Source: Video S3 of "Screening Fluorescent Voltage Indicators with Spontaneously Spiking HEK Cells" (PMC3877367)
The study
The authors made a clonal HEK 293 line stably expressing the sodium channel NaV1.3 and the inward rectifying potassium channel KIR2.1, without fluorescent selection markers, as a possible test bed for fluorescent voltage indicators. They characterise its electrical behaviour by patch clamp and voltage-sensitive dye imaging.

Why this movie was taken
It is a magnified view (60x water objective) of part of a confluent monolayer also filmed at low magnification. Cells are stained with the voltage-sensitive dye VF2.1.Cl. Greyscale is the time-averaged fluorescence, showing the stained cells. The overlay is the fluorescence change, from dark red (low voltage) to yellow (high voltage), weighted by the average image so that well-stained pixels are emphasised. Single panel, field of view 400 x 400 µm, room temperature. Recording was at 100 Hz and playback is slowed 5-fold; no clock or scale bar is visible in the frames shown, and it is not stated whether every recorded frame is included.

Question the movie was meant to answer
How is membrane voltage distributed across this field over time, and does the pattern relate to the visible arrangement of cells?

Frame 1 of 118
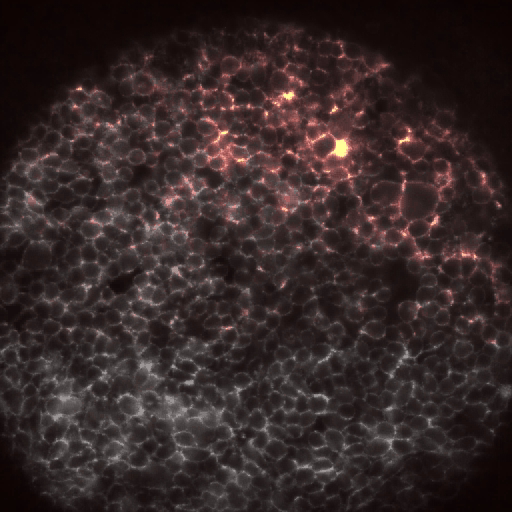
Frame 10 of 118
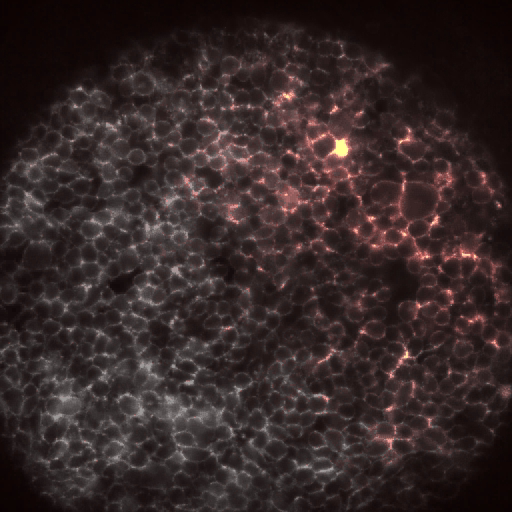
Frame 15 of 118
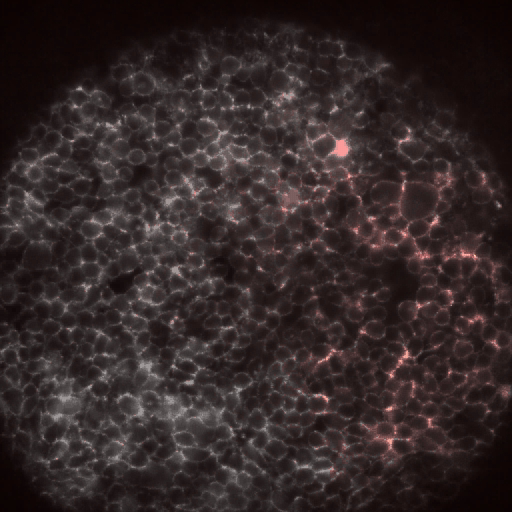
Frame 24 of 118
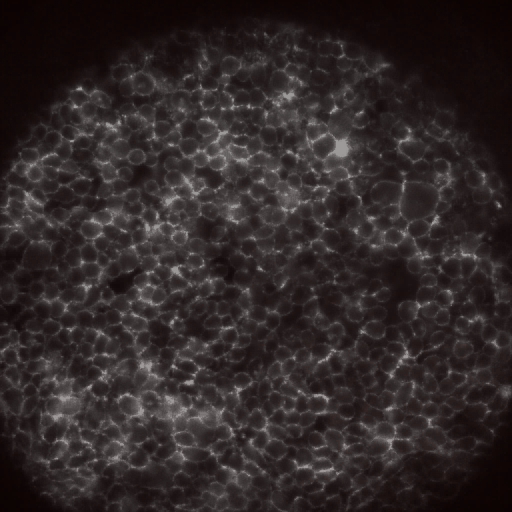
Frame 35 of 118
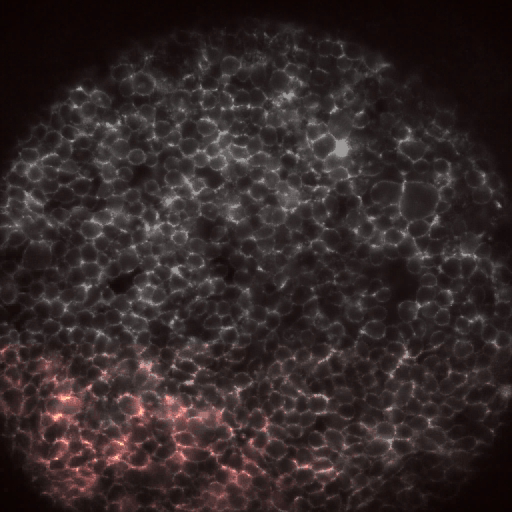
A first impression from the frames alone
Excitation turns repeatedly in one sense about a middle with no matching obstacle. Seen: three passages recruit regions in the same order (entry flank, outer flank, heavily stained body, two large cells, late-firing group), with matching stages 59-60 frames apart. The front turns around a weakly responding middle. That middle is confluent, and its small dark gaps neither delay nor bend the front. Inference: this is probably a re-entrant wave organised by tissue state (coupling, refractoriness) rather than by visible cell arrangement. If all 100 Hz samples are shown, the period is about 0.6 s. Only two channel types were added, so rotation would need no further engineered conductance. A rhythmic source outside the view is not excluded.

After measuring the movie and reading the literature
Known spiral-wave centre in a gap-free cell sheet
A wave of electrical excitation keeps turning the same way around a spot in a continuous sheet of engineered cells where no large hole explains it, which is what the authors already say this movie shows.

Engineered kidney cells carrying one sodium and one potassium channel form an excitable sheet. The first reader saw excitation circle a middle with no obstacle. The rotation is real, and it is the authors' own conclusion from this movie.

What failed comes first. The loop is not seen to close: for about nine frames per cycle everything is silent, and the next front appears from the bottom. Frame-by-frame tracking finds a rotation centre in only 71 of 106 frames, and gives false hits in 79 of 270 plane-wave frames, so I set it aside. The weak middle mostly reflects the authors' brightness weighting (r = 0.83). Timing jumps at rows 172 and 344 look like compression strips, and the apparent centre lies 7 rows from one.

What holds: the field repeats every 59.5 frames without being a copied loop. Six of six regions with two measurable onsets repeat in the same order, clockwise. The time-averaged phase map has one centre of winding one at every smoothing and ring tested, in three of three windows, and after masking the strips. The only sizeable gap found by threshold is 111-122 um away, no nearer than for a typical point.

The deciding comparison used discs as wide as this view. This field is partly active 80% of the time and silent 14%. In plane-wave movie S1, three of three discs are partly active only 15-25% and silent about half the time. Discs centred on the S2 and S4 cores are partly active 97% and 89% and almost never silent; discs 100-150 um off those cores average 66-82% and 6-17%. The movie therefore looks like a view slightly off a spiral core, not a field crossed by passing waves. A pacemaker wave bent round a block line is unlikely but not excluded.

The cause is untested. Coupling and refractoriness were not measured, and two cycles cannot show whether hidden cell differences pin the core.

The paper captions this movie 'Spiral wave center' and says centres 'did not appear associated with morphological defects (Video S3)' and drifted. All six figures were viewed; none maps this movie. The nearest other paper opened, on HL1-6 heart cells, resolves such cores as lines or groups of blocked cells. One mismatch remains: S2, the stated parent, turns anticlockwise with a 38.5-frame period.

Verdict: real, ordinary for excitable sheets, and already stated in the source. Only the numbers are added.

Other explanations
1. Pacemaker or regular wave entering from outside, about 5%. For: silent interval, entry from the bottom edge. Against: winding +1; 80% partial activity against 15-25% in 3 of 3 plane-wave discs. A pacemaker wave bent round a long block line is not excluded.
2. Rotation made by processing or compression, about 2%. For: timing steps at two rows, one 7 rows from the singularity. Against: steps have opposite signs left and right; the singularity survives masking them; the order is visible in frames.
3. Core pinned by unseen structure (small, dim or poorly coupled cells): compatible with re-entry, not excluded, perhaps 20% as a contributor. For: middle is dimmer, average 38 against 45-49 at 80-200 px; HL1-6 cores are groups or lines of cells. Against: no large gap there; authors report drift. Untested by manipulation.
4. Weak middle as display weighting: likely most of it (r = 0.83).

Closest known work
PMC3877367 (source, opened): the same finding, from this same movie; nothing is left as new except numbers (period, singularity position, disc test).
PMC6004038 (opened, passages): nearest other paper. HL1-6 atrial monolayers, spontaneous re-entry at cell resolution; cores are lines or small groups of blocked cells, perimeter 0.8-3.1 mm, never at the same place after restart. Same: functional re-entry in a homogeneous monolayer seen with cell morphology. Differs: cardiac line, calcium signal, core resolved.
PMC5291544 (opened, passages): engineered Ex293 HEK cells with connexin-43; states that re-entry had been studied in them. Differs: mainly modelling.
PMC3564921, PMC6195347 (not opened, search text only): related engineered cells and spiral-core control.

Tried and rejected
Pasted loop: rejected. Frame-by-frame singularity tracking as evidence: dropped, because it also fires in 79 of 270 plane-wave frames; its first run failed on a sign convention (corrected in 26). My first reading that silence is simply expected at a core: narrowed, since whole 400-um discs centred on S2 and S4 cores are silent only 0-1% of the time; it fits an off-centre core. Secondary humps as double firing: not trusted, same codec strip. Weak middle as low voltage: not trusted. Handedness and period mismatch with S2 as a finding: rejected as uninterpretable without acquisition records.

